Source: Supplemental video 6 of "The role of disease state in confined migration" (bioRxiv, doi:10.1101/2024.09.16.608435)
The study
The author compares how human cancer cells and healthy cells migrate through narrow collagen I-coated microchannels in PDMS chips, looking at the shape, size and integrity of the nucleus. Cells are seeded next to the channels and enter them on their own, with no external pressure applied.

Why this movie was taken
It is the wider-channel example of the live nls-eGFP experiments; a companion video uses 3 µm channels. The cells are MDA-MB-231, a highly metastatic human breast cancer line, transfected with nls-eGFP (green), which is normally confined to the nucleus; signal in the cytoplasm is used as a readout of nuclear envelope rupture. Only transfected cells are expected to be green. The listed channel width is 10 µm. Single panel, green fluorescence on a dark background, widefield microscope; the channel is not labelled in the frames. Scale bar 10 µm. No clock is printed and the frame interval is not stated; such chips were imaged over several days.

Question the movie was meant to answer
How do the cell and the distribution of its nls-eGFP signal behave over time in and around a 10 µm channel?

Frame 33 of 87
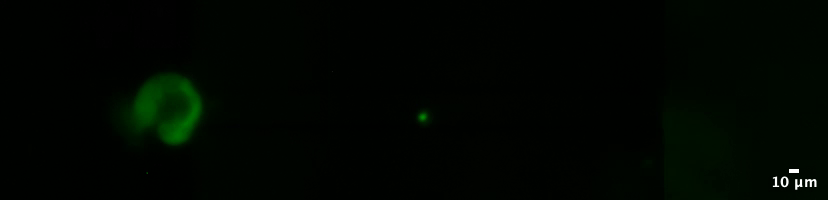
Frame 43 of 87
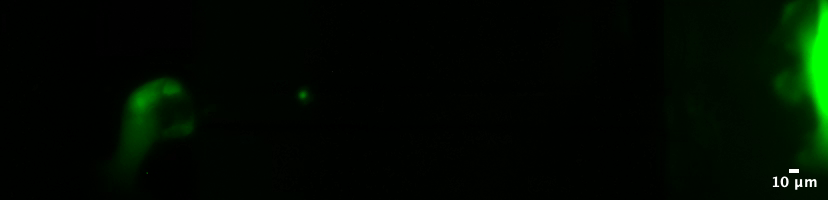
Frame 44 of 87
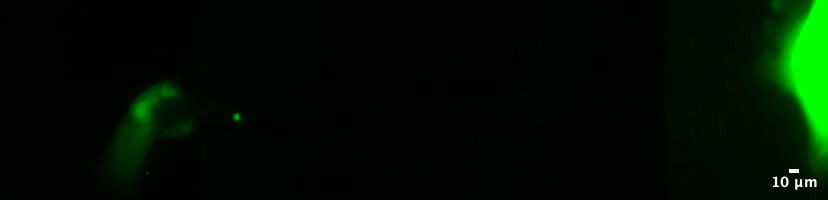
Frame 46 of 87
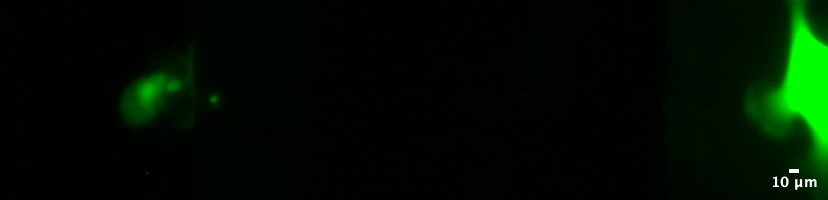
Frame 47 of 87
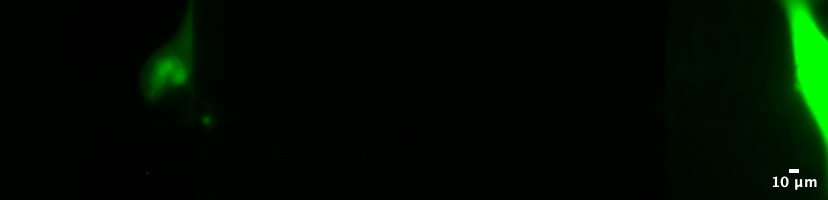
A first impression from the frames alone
Nuclear nls-eGFP contrast falls during release from the channel, not during confinement, then returns. Seen: the nucleus stays strongly bright through the channel. By frame 28 the arms outside are brighter while the nucleus is still in the exit. By 30-37 nucleus and cytoplasm are hard to tell apart, and by 50 a compact bright oval is back. My earlier notes record little change in total signal during the fall, so reporter was redistributed or blurred rather than lost. Inference: the envelope may fail transiently when the nucleus is decompressed or bent around an obstacle at the exit, then reseal and refill. Thick rounded cytoplasm, a folded nucleus or defocus could give the same picture.

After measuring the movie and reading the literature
Nucleus drapes round obstacle; partial leak cannot be decided
In one cancer cell leaving a channel the green nucleus seems to fade and then return, but it stays visible as a bright crescent bent round an object at the exit, so complete leakage is unlikely, while a partial, repaired leak cannot be told apart from simple changes in thickness.

Tests that could not be run come first: no chromatin marker, no rupture reporter, no depth and no clock exist for this movie, so whether the envelope opened cannot be settled. There is also no movie here of a known rupture in which the cell keeps its reporter. The forward model I could run came out partly against the simple geometric reading.

In this one cell (1 of 1) nuclear contrast does fall at the exit and return. Peak signal is about 250 in the channel, 92-112 at frames 33-39 and about 170 at 49-50. But the nucleus does not vanish. A dark body sits at the mouth with the cell's arms already around it; the nucleus meets it, becomes a wedge, a crescent, then two lobes joined by a bridge, and slips off over one side. The decline in nuclear share also starts inside the channel, 0.46 to 0.34, so release is not cleanly separated from confinement.

For geometry: between frames 23 and 33 mean signal halves while area doubles, and nuclear share is flat from 21-26 to 31-34 at three thresholds. Signal outside the nucleus shows no sustained rise. Contrast dips again at 53-57 with no exit event. In the single comparable exit, in the 3 um movie, a sharply bent nucleus keeps its share, 0.50.

Against it: nuclear excess over local cytoplasm falls by 0-38% at 31-34 and by about 22-52% at 36-39, depending on threshold, and then recovers. A model of an unleaked nucleus predicts a crescent 2.2-4.0 times brighter than the lobes, and a half leak 1.6-1.9; the observed value is 1.3-1.5. The model assumes lobe thickness, and thicker lobes outside the channel would remove the mismatch, but I cannot measure that. Complete mixing, predicted 0.94, does not fit. Mitosis is unlikely because the lobes rejoin as one nucleus.

I therefore hold geometry alone at about 62% and partial transient leakage at about 30%. Both mechanisms are inferred; only the shape sequence and the contrast are seen. The object's identity as another cell is inferred too.

The paper's Fig. 7 plots the ratio before and inside channels only and reports no reduction at 10 um; exit is not analysed. The nearest work, on microposts, already shows nuclei lobing around obstacles with rare rupture. New here is one example at a channel mouth, and a caution that ratios at exits need a chromatin reference.

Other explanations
1. Partial transient envelope rupture or leakage at exit, then recovery (about 30%). For: model mismatch; excess share falls and recovers 0.12 to 0.23 (36-39 to 46-51); arms brighten; strong bending. Against: nuclear share flat to 31-34; no sustained rise outside the nucleus; edge persists; nuclear share was already falling in the channel.
2. Complete mixing (about 2%). Against: crescent/lobe stays 1.3-1.5 where the model gives 0.94.
3. Mitosis (about 2%). Two lobes at 36-47, but they rejoin as one nucleus with no two daughters.
4. Defocus, bleaching or saturation alone (about 4%). Saturation ends by 23, edges are sharp; defocus may add at 53-59.
Object identity (neighbour cell, debris, vacuole, engulfed cell) is a separate open question.

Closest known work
PMC9376816 (passages opened), nearest: fibroblast nuclei pass microposts by deep invaginations between lobes and recover; rupture rare (about 5%, BAF-scored). Same: nucleus lobed by an obstacle, recovers. Left as new: one cancer-cell example at a channel mouth with a larger, possibly cellular obstacle; no rupture marker.
PMC5896979 (passages opened): NLS-GFP loss and re-import scored against H2B, with the mitosis caveat. Same readout; this movie lacks the H2B reference.
PMC6627020 (passages opened): nuclear rounding and recoil after pores; leakage not the subject of the passages read.
PMC13661264 (passages opened): small nls-emGFP leakage without rupture in deformed zebrafish nuclei; a possible parallel.
PMC10907354 (abstract only): crescent nucleus of the outer cell in entosis; engulfment not shown here.
PMC4833568 not available.

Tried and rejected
Otsu masks changed meaning between frames (share 0.24-0.52 across 10-37). Midpoint masks shrink when contrast is low (share 0.04 at 34). Edge-based masks were used, then tested at three thresholds and two edge scales: scale matters little, threshold matters much for the excess. My first claim that geometry explains it at 80% was weakened by the forward model and by this sensitivity test. Positive control: the video 4 cell loses signal altogether (red about 545k to 95k; green 664k to 222k), so it shows the metric sees a fall but is not a rupture with reporter retained; no such control exists here. Model heights and blur are assumed, not measured. Bleaching not fitted.

